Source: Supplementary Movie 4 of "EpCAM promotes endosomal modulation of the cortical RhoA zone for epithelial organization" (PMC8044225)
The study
The authors ask what EpCAM, a transmembrane protein made by epithelial cells, does in single human intestinal epithelial cells (Caco2) plated on collagen. They compare control cells with EpCAM-knockdown cells, looking at cell shape, movement, the actin cytoskeleton and contractility.

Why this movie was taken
It is the control for actin imaging in living cells. It shows a Caco2 cell carrying a non-target shRNA (shNT), so EpCAM is not silenced, and expressing LifeAct-GFP, which labels filamentous actin (shown in gray; brighter means more labelled actin). Single panel, spinning-disc microscope, 100x oil objective. The clock runs from 00:00 to 02:00, read as hours:minutes. It is not stated how long after plating 00:00 is. The supplement says one image every 5 min, but the file has 13 frames, which would fit about 10 min per frame; use the printed clock. Scale bar 20 µm.

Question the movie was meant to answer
In a single control cell after plating, how are actin structures arranged, and do their arrangement and the cell's outline change over two hours?

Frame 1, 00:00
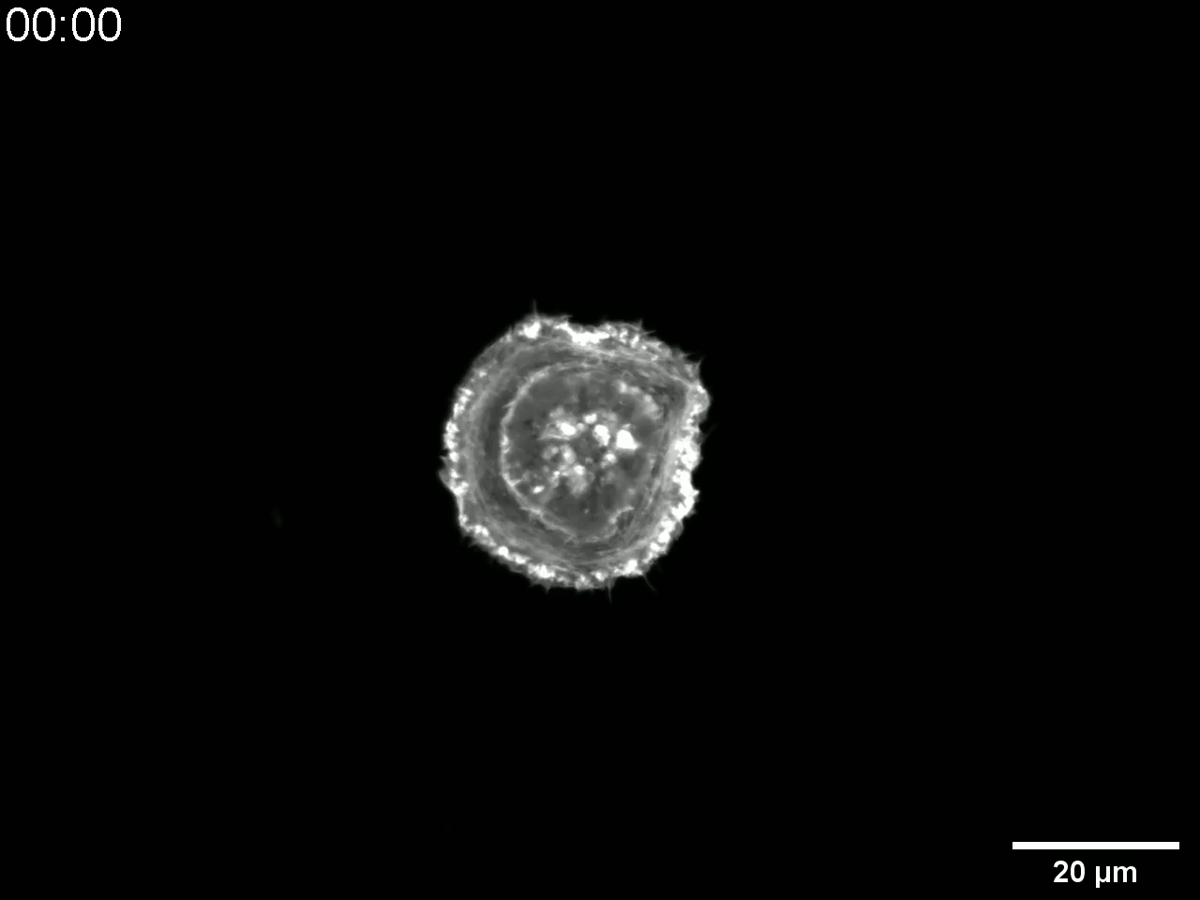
This lone Caco2 cell, an enterocyte-like cell with no neighbours to adhere to, has organised its actin around collagen contact alone, as concentric zones in a nearly round body about 33 µm across. In spreading cells generally, Arp2/3 and formins polymerise actin at the edge, integrins couple it to the matrix, and myosin II bundles and pulls it inward as transverse arcs. A balance of protrusion and tension around the perimeter keeps the cell round, whereas a local imbalance can polarise it. Because EpCAM is still present, this cell sets the baseline for asking whether its loss alters that balance.

LifeAct is brightest in a nearly continuous rim of puncta, probably dense actin at small adhesions or in ruffles, with short spikes that could be filopodia or retraction fibres. Inside it, fine filaments run parallel to the edge, as expected of a contractile circumferential belt, although myosin is not labelled. A thin inner ring encloses the cell body, where bright clumps may be microvillus-like dorsal actin or actin on vesicles. I see no thick stress fibres crossing the cell. One flank is straighter, with a dense rim and a blunt corner, a slight asymmetry that one frame cannot show to be polarity.

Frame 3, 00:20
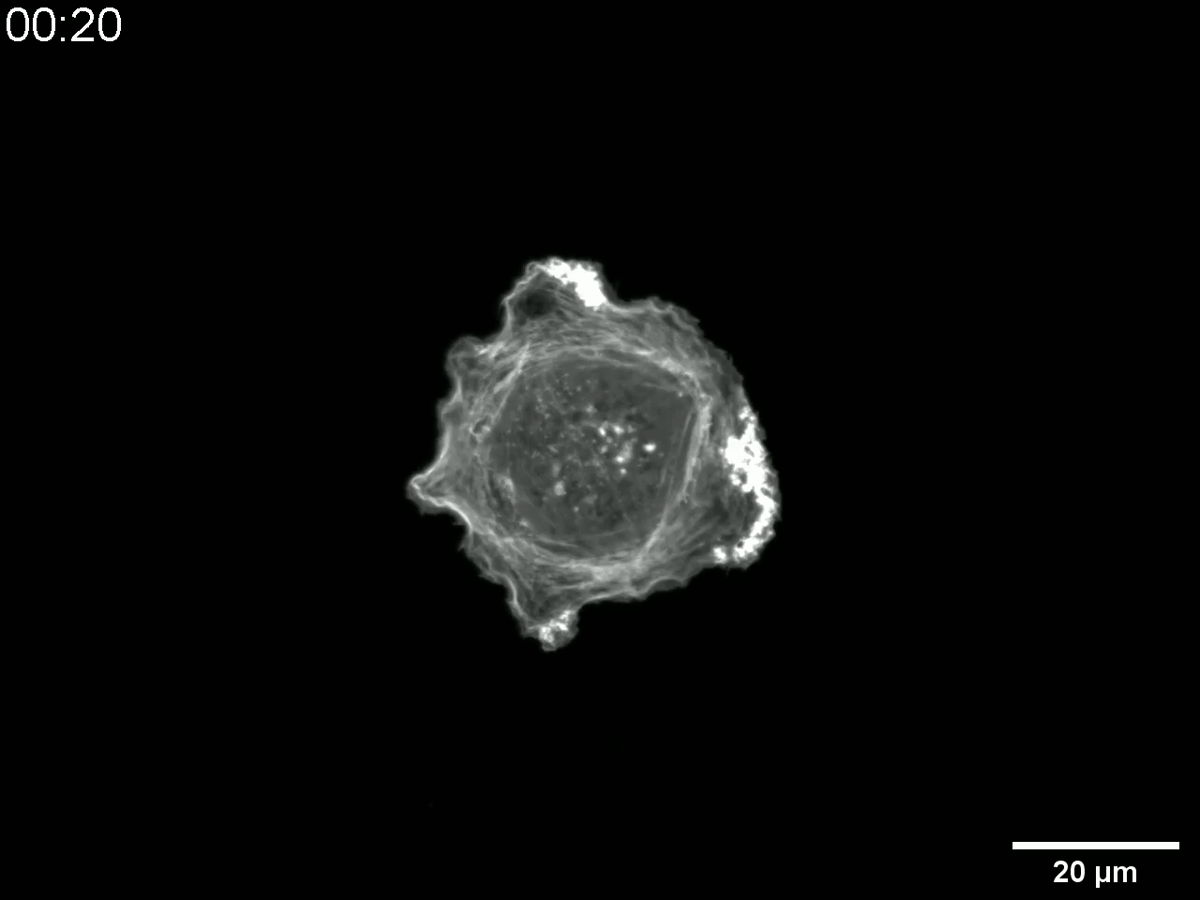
The cell is still spreading, now unevenly: its contact area has grown from about 860 to 1,360 µm², equivalent to widening from 33 to 42 µm, and it has replaced its uniform rim with a few separate protrusive sites. By 00:10 the actin puncta had broken into segments, and by 00:20 they are concentrated in a large patch on the formerly straight flank and in two smaller lobes. That flank advanced about 9 µm, so the early asymmetry did foreshadow where the edge would push furthest, though the two lobes pushed out 6–7 µm and still compete. Because the puncta persist on protruding edges, ruffling or Arp2/3-driven actin assembly now seems likelier than adhesions alone.

Between lobes the edge is scalloped, and a pointed corner has bright concave sides, as expected where tension pulls the edge between anchored points. The circumferential filaments have become a broad, increasingly polygonal belt, with straight bundles facing the large patch, probably actomyosin under tension. The inner ring is no longer distinct, and the central clumps have shrunk to small puncta, perhaps as the cell flattens and dorsal folds are used up or leave the focal plane.

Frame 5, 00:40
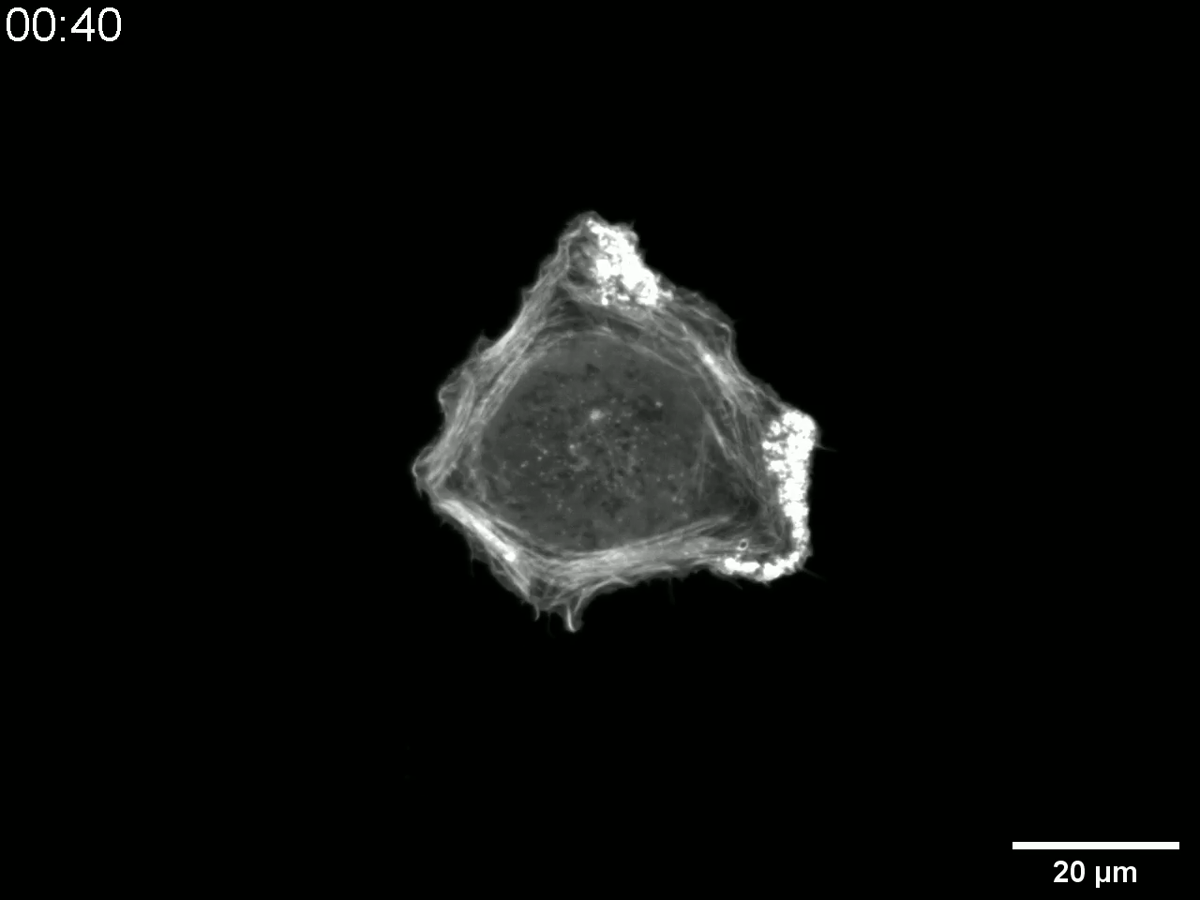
The cell is resolving the competition among its protrusions, keeping two and abandoning the third. The lower lobe lost its puncta by 00:30 and drew in about 2 µm, leaving spikes that are probably retraction fibres, while the two bright patches broadened and their edges advanced roughly 4–5 µm. The upper patch kept an even pace, whereas the large one slowed after 00:30, so the upper site was then pushing at least as hard. The pointed corner barely moved, as expected of a firm adhesion, and the cell took on an angular outline with its vertices at the patches, this corner and the remnant of the abandoned lobe.

The circumferential belt has been remodelled into thick bundles along the nonprotruding sides, spanning the corners. Tension probably aligns and merges these filaments, and tensed edges would in turn resist protrusion, helping confine assembly to the patches. Conversely, the straight bundle facing the large patch has thinned to a few filaments, so that part of the belt was transient; its disassembly or redistribution may ease further advance there.

The patches are now granular fields several micrometres deep, so clustered podosome-like adhesions or microvillus-like folds remain possible alongside ruffles. The large central clumps have gone.

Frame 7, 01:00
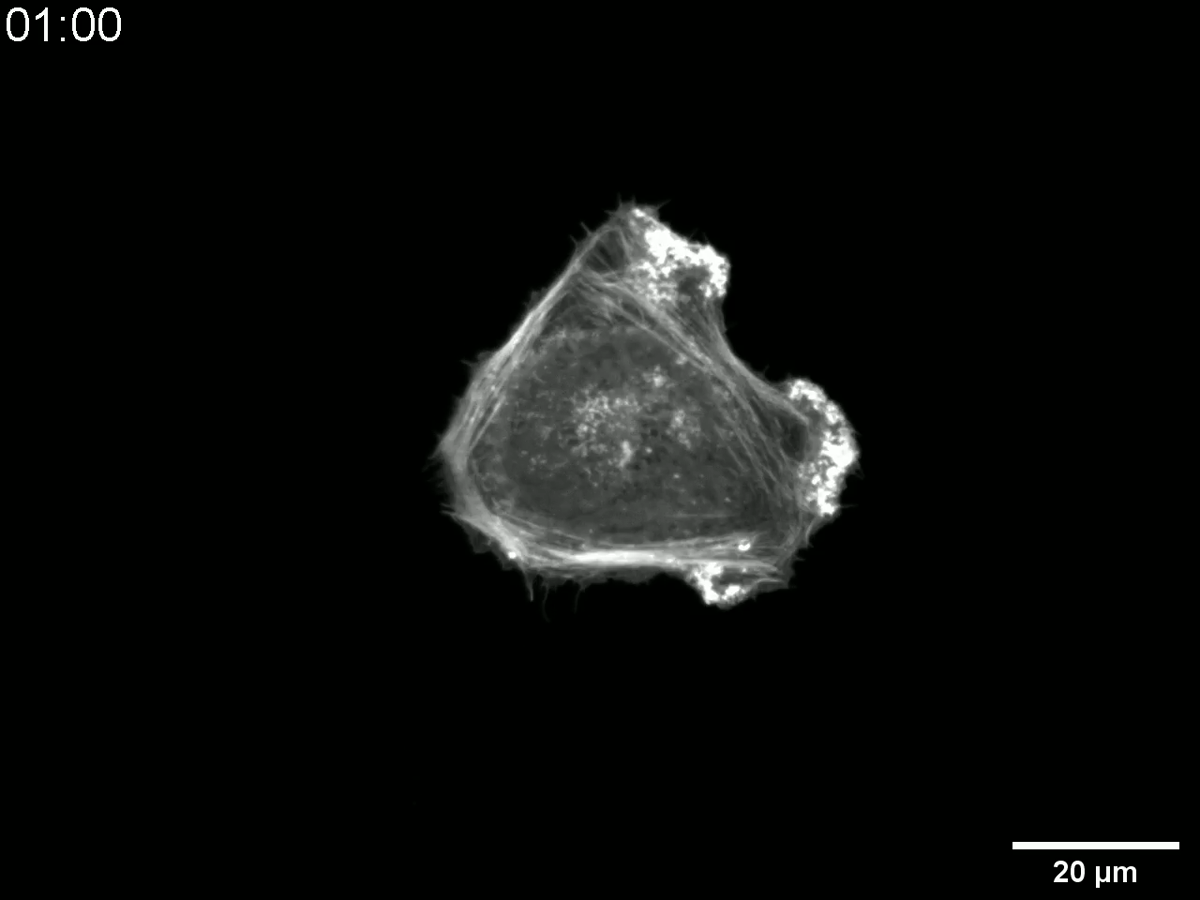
The cell is beginning to polarise, with protrusion and retraction now on opposite flanks. The large patch's edge advanced steadily by about 5 µm, while the opposite pointed corner held until 00:50, then blunted and drew in 2–3 µm. That corner was therefore less firmly anchored than I suggested; contraction probably overcame its adhesions. The lower flank also tightened, leaving fine trailing spikes that are probably retraction fibres.

The large patch had split by 00:50, when actin puncta vanished from its corner, so three protrusive sites now compete again. Its main part became a crescent with actin-poor cytoplasm behind it, while the upper patch swung toward the same flank. Such edge-following suggests continual assembly and turnover, although mobile podosomes could do this too.

Between those patches, the edge is deeply concave and backed by long, straight bundles, consistent with tension spanning two advancing anchors. Fine puncta have reclustered centrally, perhaps dorsal microvilli or vesicle-associated actin, so the earlier central loss was not permanent.

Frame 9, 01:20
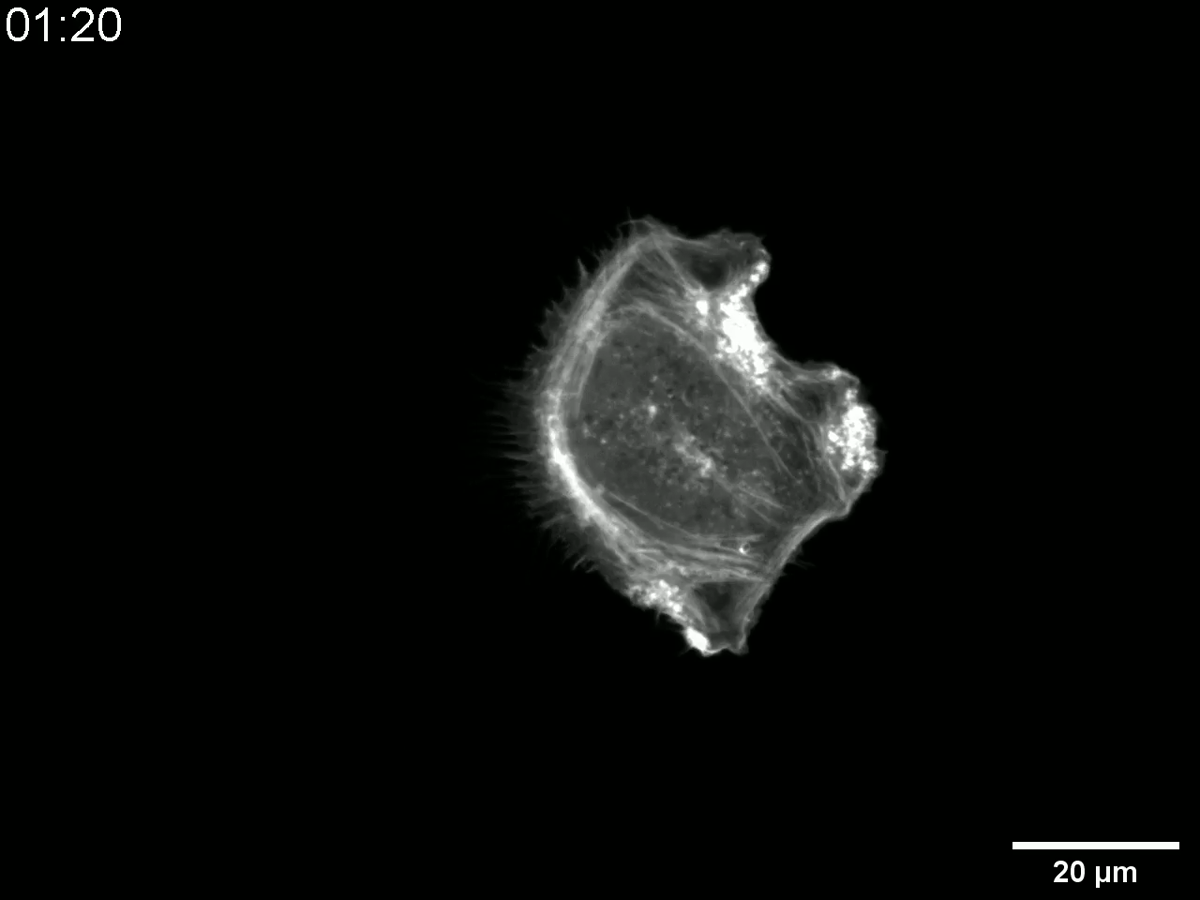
The cell has released its rear and begun to move as a polarised unit. Until 01:10 the rear corner nearly held, yielding under 2 µm, and sharpened while the flanks beside it pulled in, so I was premature in calling it weakly anchored. Between 01:10 and 01:20 it then retracted about 8 µm, far faster than the large patch's roughly 3 µm advance over the whole interval. That suggests contraction exceeded adhesion strength, although adhesion disassembly could also have released it. The former corner is now a smooth, convex actin arc, probably actomyosin, fringed by spikes best read as retraction fibres.

The front remains divided: the lower lobe extended about 6 µm, mostly before 01:10, while the large patch became smaller. The upper patch lost puncta from its tip and concentrated them along the concave edge, which advanced about 3 µm as its bundles thinned. Tension there therefore did not permanently exclude actin assembly, and protrusive sites can still relocate. The central puncta dispersed, then regathered as a small streak, showing that this actin also remains dynamic.

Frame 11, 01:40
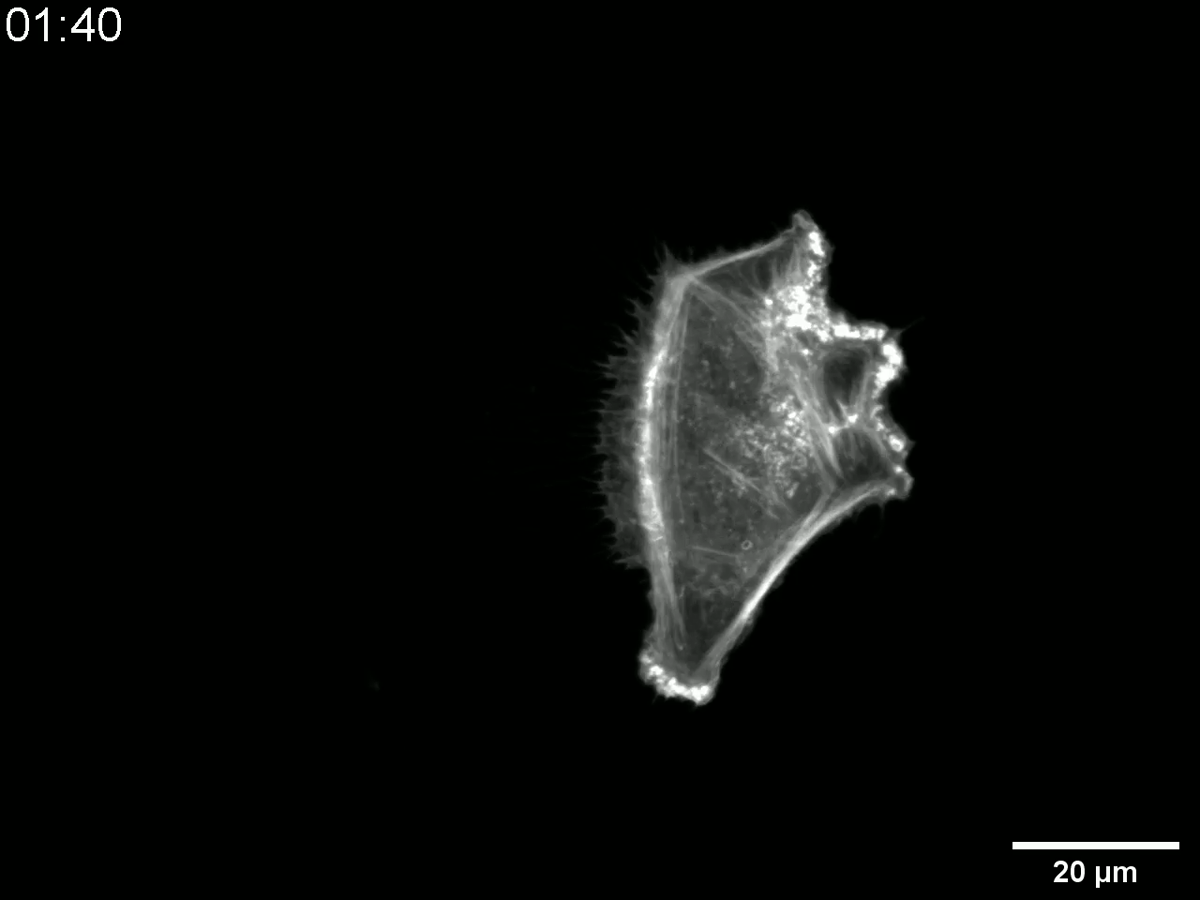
The cell keeps moving as a polarised unit, but its body advances faster than its front, so it narrows from about 40 to 32 µm between the rear actin arc and the leading edge. The rear arc moved about 8 µm by 01:30 and only 3 µm afterwards, while the large patch's edge advanced 3–4 µm in total. The rear actin arc straightened as it slowed, as expected of a contractile cable stretched between two more resistant ends. Its short spikes advanced with it, so older retraction fibres must have detached or been drawn in as new ones formed.

The upper patch advanced about 7 µm and joined the large patch along a punctate rim, partly unifying the front. The lower lobe, which I counted as front, is better read as a lateral pole: it extended 5–6 µm sideways and gathered puncta at its tip. The bundles crossing its base largely disappeared while its concave front side gained a long, bright bundle, probably as tension shifted to the perimeter. Central puncta regathered farther forward, probably carried with the body.

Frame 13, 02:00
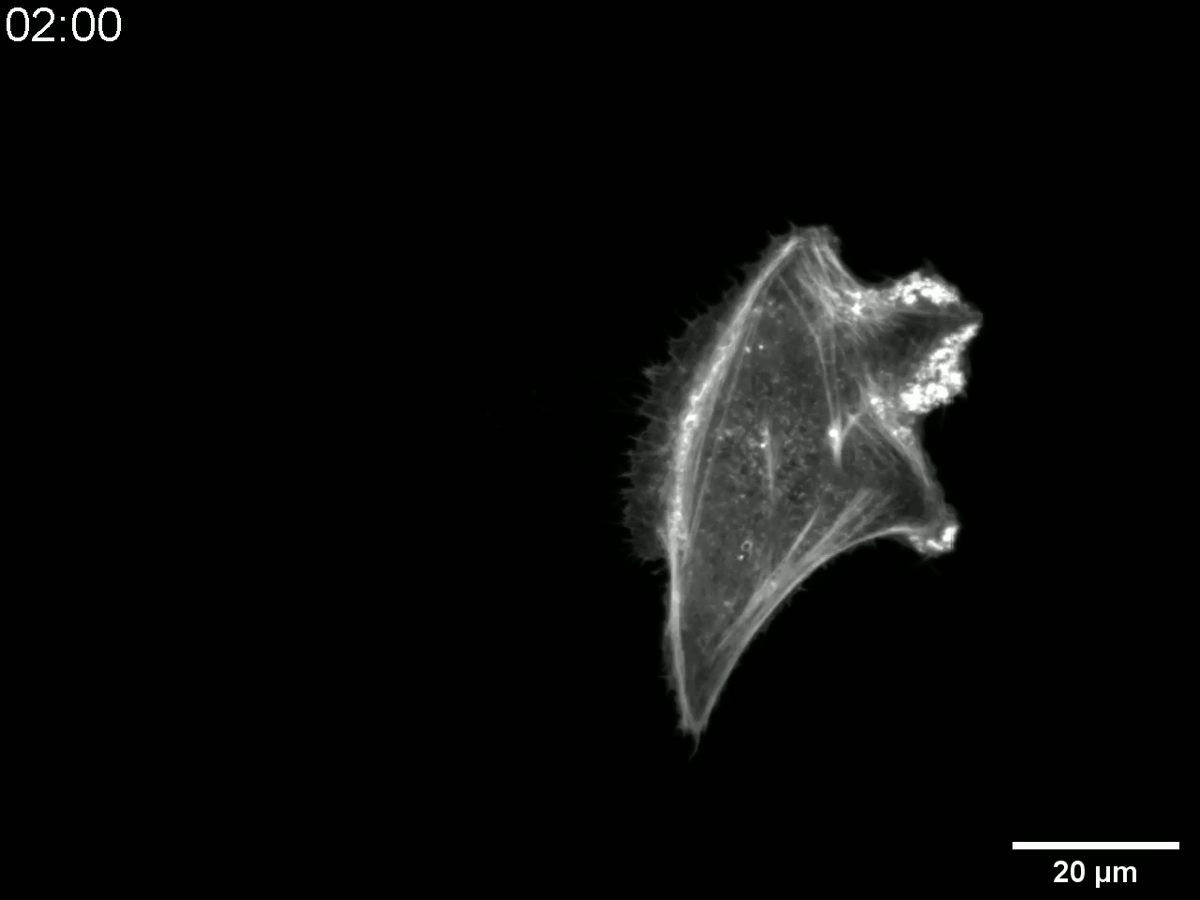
The cell keeps moving in the same direction, but its front now outpaces its rear, reversing the previous interval. The leading lobe advanced about 9 µm at a steady pace, while the middle of the rear moved only 3–4 µm. The cell is concentrating protrusive actin there: the upper tip lost its puncta by 01:50, and the lateral pole lost most of its puncta by 01:50 and tapered to a point after its extension stalled. Two thick granular clusters now dominate the leading lobe, with a smaller one at the lower front corner.

The upper rear corner gave way, mostly by 01:50, so one actin arc now spans the two tips, probably a contractile cable held by their adhesions. The concave flank's bundle fanned toward the lower front corner, perhaps redistributing load. A bright node where inner bundles converge stayed put as the front advanced, suggesting attachment to collagen. Central puncta did not advance with the cell, weakening my idea that the body carries them.

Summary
This isolated cell adheres to collagen through sites that resist tension. Protrusions push its edge outward, while peripheral bundles, probably actomyosin, pull between those sites. At 00:00 the forces looked nearly balanced: the cell was round, about 33 µm across, with a punctate actin rim around circumferential filaments. By 00:20 its area had grown by more than half (860 to 1,360 µm²) and it had confined the puncta to a few protrusive sites. By 00:40 it was angular, with thick bundles along its nonprotruding sides.

Net spreading ended near 1,600 µm² at 00:50–01:00, after which advance was matched or exceeded by retraction until 01:30. One flank kept advancing while the opposite corner began to yield by 01:00 and retracted about 8 µm between 01:10 and 01:20. Protrusion thus became asymmetric before rear release, so contraction at the rear probably completed the polarity rather than starting it. From 01:20 to 02:00 the cell crawled with a long actin arc at its rear and granular clusters at its front, shifting from rear-led to front-led advance. Over two hours the cell's centre moved roughly 25 µm.

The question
Yes, both changed. The control cell went from concentric actin zones in a round outline (00:00), to patches and side bundles in an angular one (00:40), to opposed protrusion and retraction (01:00), and finally to a front-rear polarised form elongated across its direction of travel, with a rear arc and leading clusters (01:40, 02:00). Thick bundles stayed mainly peripheral, although inner filaments appeared late.

The movie answers this clearly for this one cell, and partly for control cells in general: unlabelled control cells in Supplementary Movie 1 also polarise, often with a broad ruffled front and elongation across the direction of travel. It cannot by itself show what EpCAM contributes. The knockdown cell in Supplementary Movie 5 spreads to about 120 µm and stays nearly round, but that is one cell against one. LifeAct does not reveal myosin activity, adhesions or force, and the time since plating is unknown.

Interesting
1. The densest actin puncta mark edges that usually advance and leave edges that stall. From 00:10 on, at least three-quarters of the brightest edge advanced over the next 10 min whenever such edge was present, against at most two-fifths of the rest. They could be microvillus-like folds, ruffles or podosomes; dark folds on the front of control cells in Supplementary Movie 1 favour ruffles. The association is fairly certain, their identity is not. Z-stacks with ezrin, cortactin, Tks5 and vinculin, plus Arp2/3 inhibition, would separate these.

2. A roughly 1 µm actin ring with a dark centre first appeared at 00:20 in the punctate patch and stayed within about 1 µm of the same spot on the substrate until 02:00, brightening and fading as the cell moved over it, with another bright spot or small ring beside it at 02:00. It may enclose a collagen-bound particle or be a stable adhesion or uptake site. I am fairly sure it is one structure; its changing brightness argues against a fixed optical shadow without excluding an artefact. Faster imaging with labelled collagen, a membrane dye and vinculin would test this.

3. A dim, spiky fringe about 4–6 µm wide persists behind the rear arc (01:40, 02:00). Contraction may be set inward from the true edge, leaving thin membrane that trails and renews. I am confident of the fringe, unsure of the mechanism. Membrane and myosin labels, with laser cutting of the arc, would test it.

